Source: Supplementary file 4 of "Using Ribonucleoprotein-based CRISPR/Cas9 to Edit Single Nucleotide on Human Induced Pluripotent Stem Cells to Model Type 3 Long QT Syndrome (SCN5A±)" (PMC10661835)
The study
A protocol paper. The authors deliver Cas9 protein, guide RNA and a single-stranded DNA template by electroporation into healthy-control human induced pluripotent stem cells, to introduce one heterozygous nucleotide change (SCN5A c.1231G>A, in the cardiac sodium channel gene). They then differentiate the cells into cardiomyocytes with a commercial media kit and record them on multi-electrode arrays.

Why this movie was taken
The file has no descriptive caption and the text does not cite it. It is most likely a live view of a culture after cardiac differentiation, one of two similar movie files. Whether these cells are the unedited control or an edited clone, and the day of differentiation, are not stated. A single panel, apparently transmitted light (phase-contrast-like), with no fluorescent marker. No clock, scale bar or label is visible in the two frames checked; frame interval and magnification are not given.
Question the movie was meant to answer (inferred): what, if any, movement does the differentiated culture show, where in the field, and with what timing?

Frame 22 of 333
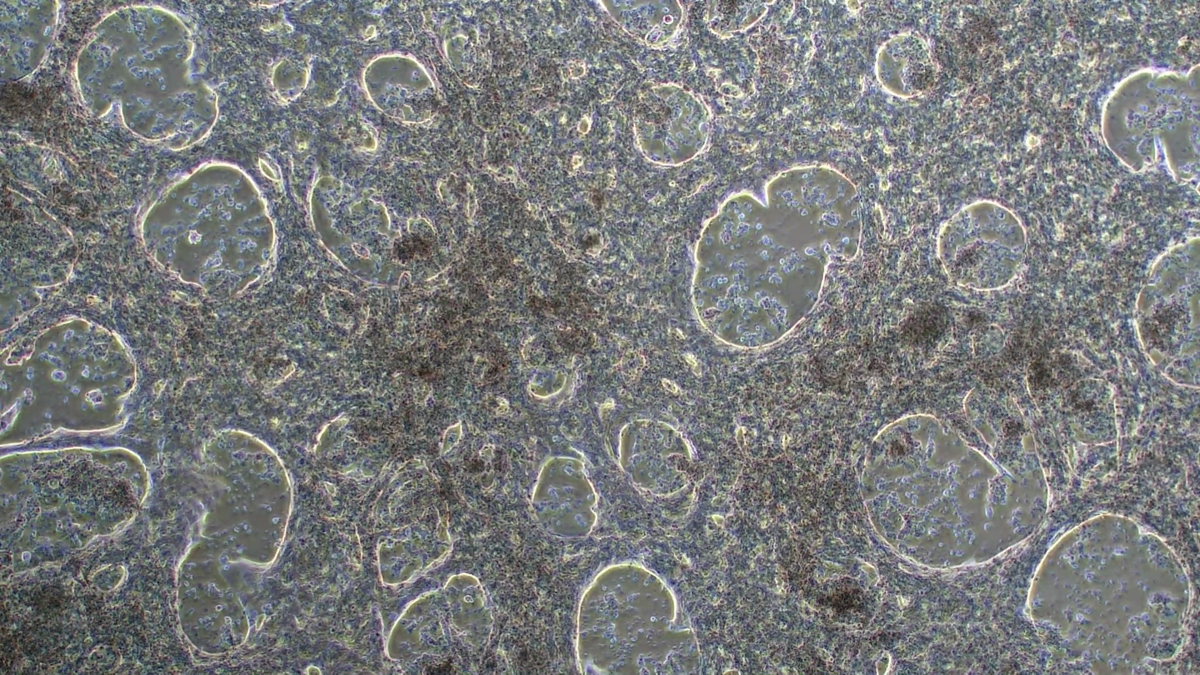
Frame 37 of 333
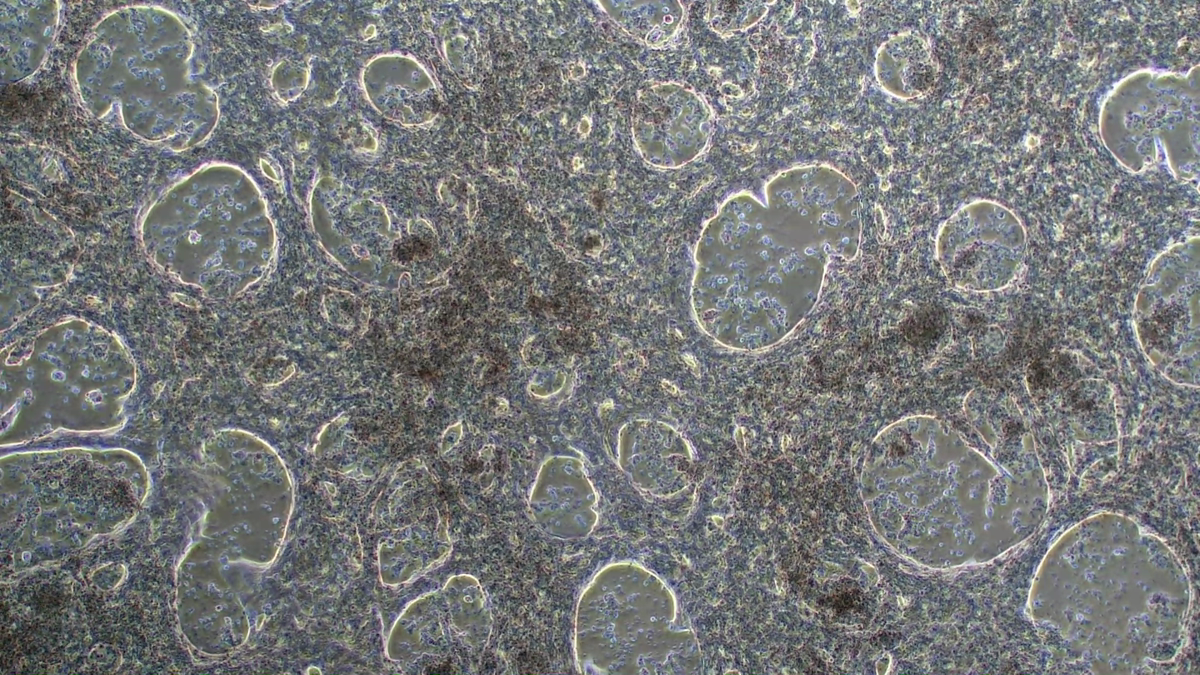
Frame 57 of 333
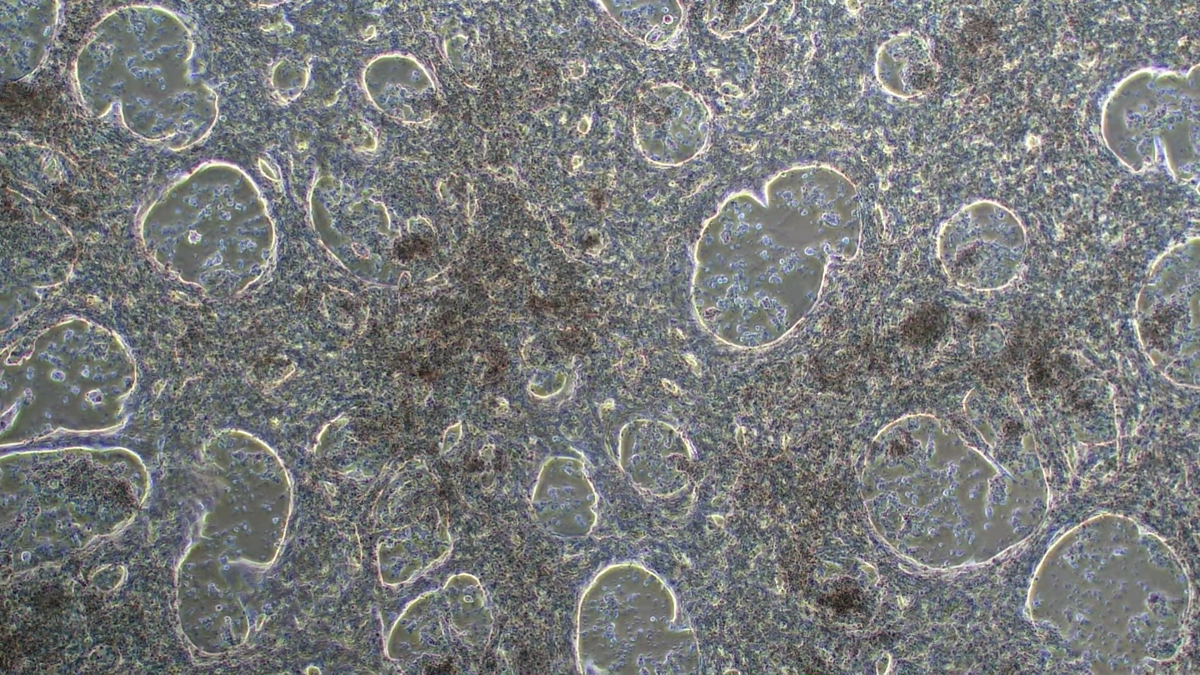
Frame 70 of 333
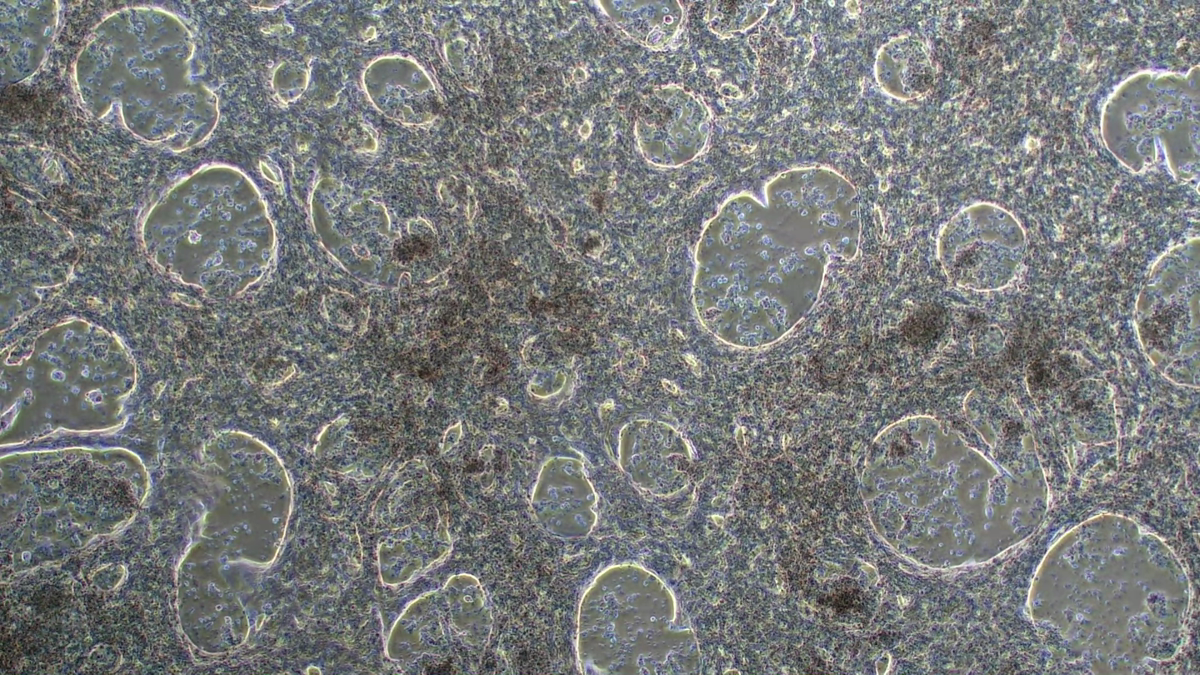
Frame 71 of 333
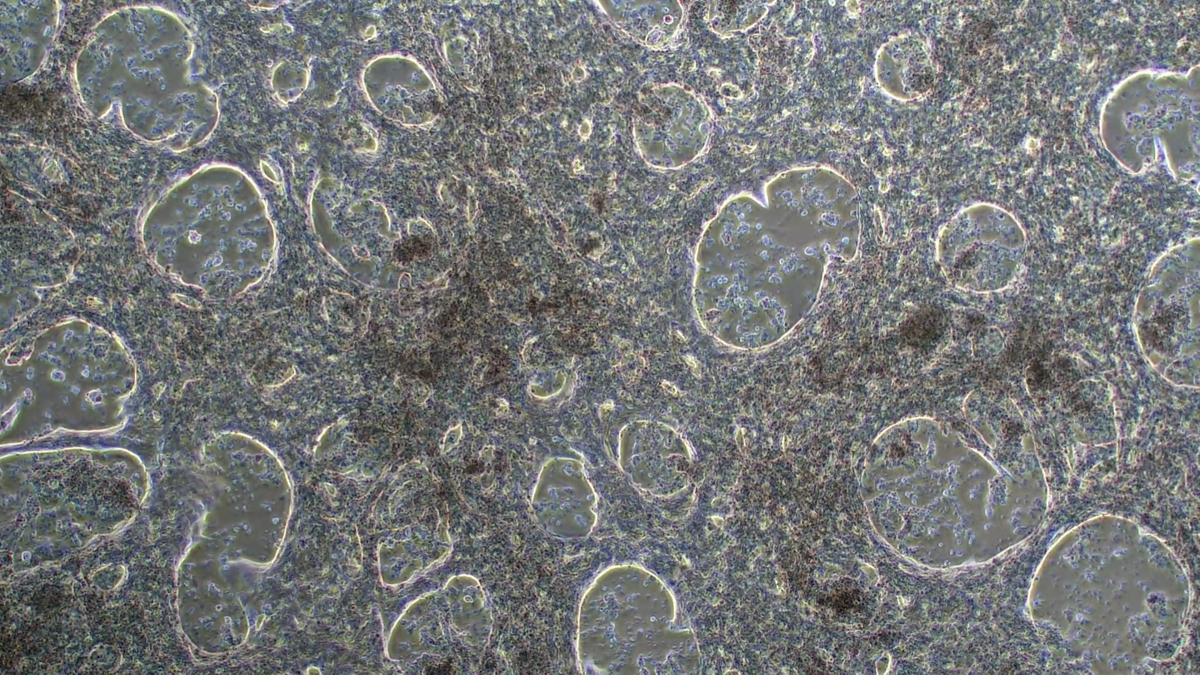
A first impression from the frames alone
One half of the beat has a fixed length and the other absorbs nearly all variation, suggesting the narrow-opening state is the contraction. From the noted transition frames, the nine complete narrow phases last about 15, 16, 16, 16, 16, 17, 17, 16 and 17 frames. The nine wide phases last about 7, 20, 13, 17, 15, 18, 23, 26 and 23. A narrow phase keeps almost the same length after a 7-frame or a 26-frame wide phase. In cardiomyocytes the action potential and calcium transient normally set the contraction length, while the pause follows the pacemaker, so timing favours contraction in the narrow state. Geometry points the other way, because tissue between openings bunches on average when they are wide. If timing is right, cells around the openings may squeeze them like rings and passive tissue would spread between. The nearly flat dependence on the preceding pause would then be a mechanical restitution curve readable from this movie, with at most a 1 to 2 frame rise that is close to timing error.

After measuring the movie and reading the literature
Fixed-length squeeze, variable pause in heart-cell sheet
In one beating sheet of lab-grown human heart cells, the state with narrowed holes lasted almost the same time in nine of nine beats while the wide state varied nearly four-fold; timing suggests the narrowed state is the contraction, but tissue between the holes spreads slightly in that state, which counts against it.

No test here can name the contracted state directly: calcium, voltage, myosin inhibition and staining are all missing, and the one strain test that could be run went against the reading. What follows concerns one movie and nine beats.

The timing is firm. The sheet alternates between a state with narrowed openings and one with wide openings. All nine complete narrow phases last 15.1-17.2 frames (CV 3.5%); the nine wide phases last 6.8-25.9 (CV 33%). The same asymmetry appears in 11 of 11 tracked regions and 99% of 1804 flow tiles. Narrowing is real in 17 of 18 openings, each in 9 of 9 beats, though two barely change and one moves the other way.

Three features favour narrow as the contraction, at about 80%. Its length hardly varies, while the opposite reading needs active phases varying 3.8-fold between near-constant rests. Its median trace looks like a twitch, with abrupt onset, early peak and steady decline in 9 of 9 beats, against a flatter wide baseline. And regions enter it more synchronously than they leave it in 9 of 9 beats. In the paper's other movie, tissue converges during a fast-onset state, but that field cannot test the timing claim.

The measurements against it matter. On narrowing, tissue away from openings expands by 0.41-0.46% and the band around them by 1.4-1.7%, each in 9 of 9 beats. Darker tissue does not converge. The twitch-like shape is missing in 28% of tiles, some rims creep through the wide phase, and peak speed is uninformative. A sheet that contracts on going wide remains possible, about 17%.

The ring-squeeze mechanism is untested. Bands shorten along the rim around 15 of 18 openings but lengthen radially by more in 18 of 18, which inward motion alone would produce. Uneven muscle patches on a rigid dish, where neighbours are stretched during contraction as modelled in PMC9299844, are at least as plausible. The restitution curve is not established: narrow length rises with the preceding pause (p 0.02), but not after detrending (p 0.50) or without the shortest pause (p 0.20).

The source passages, Fig. 3, graphical abstract and supplement pages viewed contain no analysis of this movie. Nearest is PMC3984432, where relaxed time varies far more than contraction time across 13 single cells. That a pause varies more than a beat is ordinary; what is left is a beat-to-beat case in a perforated sheet whose average strain and timing disagree. Genotype, day and frame rate are unknown, so nothing follows about long QT syndrome.

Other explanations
1. Wide is the contraction (about 17%). For: tissue bands and tissue away from openings both shrink in 9 of 9 beats on going wide, the simplest behaviour of a contracting perforated sheet; overshoots at widening could mark an activation wave; an LQT3 edit might give long, variable action potentials, genotype unknown. Against: active durations would be 6.8-25.9 frames between near-constant rests, the rest would decay and the active state would be nearly flat, and activation would be less synchronous than relaxation in 9 of 9 beats. Overshoots alone do not discriminate.
2. Timing or encoding artefact (under 2%): 11 of 11 regions, 99% of tiles and three thresholds agree.
3. Different regions contract in different states (about 5%, overlapping with the others): onset order is only partly shared (rho 0.56), 1 of 18 openings moves oppositely and 28% of tiles lack the majority shape.
4. True restitution: confounded by drift and one short pause; cannot tell.
5. Given narrow is contraction: rings squeezing round the openings (about 25%) against uneven active and passive patches on a rigid dish, or out-of-plane motion (about 75%). Bands shorten along the rim around 15 of 18 openings, by 0.1-2.1%, but lengthen radially by more in 18 of 18. Any inward rim motion produces that pattern, so it is not evidence for rings.

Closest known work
Nearest: PMC3984432 (opened in part). Video of single hiPSC cardiomyocytes splits beats into contraction, contracted, relaxation and relaxed times; across 13 cells relaxed time ranges 373-3949 ms, contraction 164-451 ms. Same: variation lies mostly in the pause. Differs: between cells, no sheet with openings. Left as new: one beat-to-beat example (9 beats) in a perforated sheet where the probable contraction has expanding average tissue area. PMC5140066 (opened in part): hiPSC-CM field potential duration rises weakly with interspike interval (slope 0.155, 96 samples); electrical, between samples. PMC6403385 (opened in part): beat-to-beat interval and field potential duration scaling in hiPSC-CM aggregates; no motion. PMC9299844 (opened in part): monolayers on rigid plastic move multiphasically despite uniform action potentials, and its model has neighbours stretched during contraction; no holes, no phase-length analysis in the passages read. PMC5805275 (opened in part): contraction duration from video is prolonged in LQT1 alongside QT. PMC7511828 (abstract only): motion vectors with field potential in hiPSC-CM sheets.

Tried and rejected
Restitution curve: not established after detrending or dropping the first pause. Peak tile speed as polarity test: uninformative. Convergence of darker, thicker tissue in the narrow state: none found by brightness class (rough opening mask, so repeated with 18 hand-drawn openings). Ring squeeze from rim strain: circumferential shortening in 15 of 18 but radial lengthening larger in 18 of 18, and required by inward rim motion anyway. Overshoots at widening: symmetric between readings. Seconds and heart rate: frame rate unknown. A first optical-flow run returned nothing and was redone with another method. The other movie's first component is drift; its second was used. Not possible here: calcium, voltage, myosin inhibition, staining.

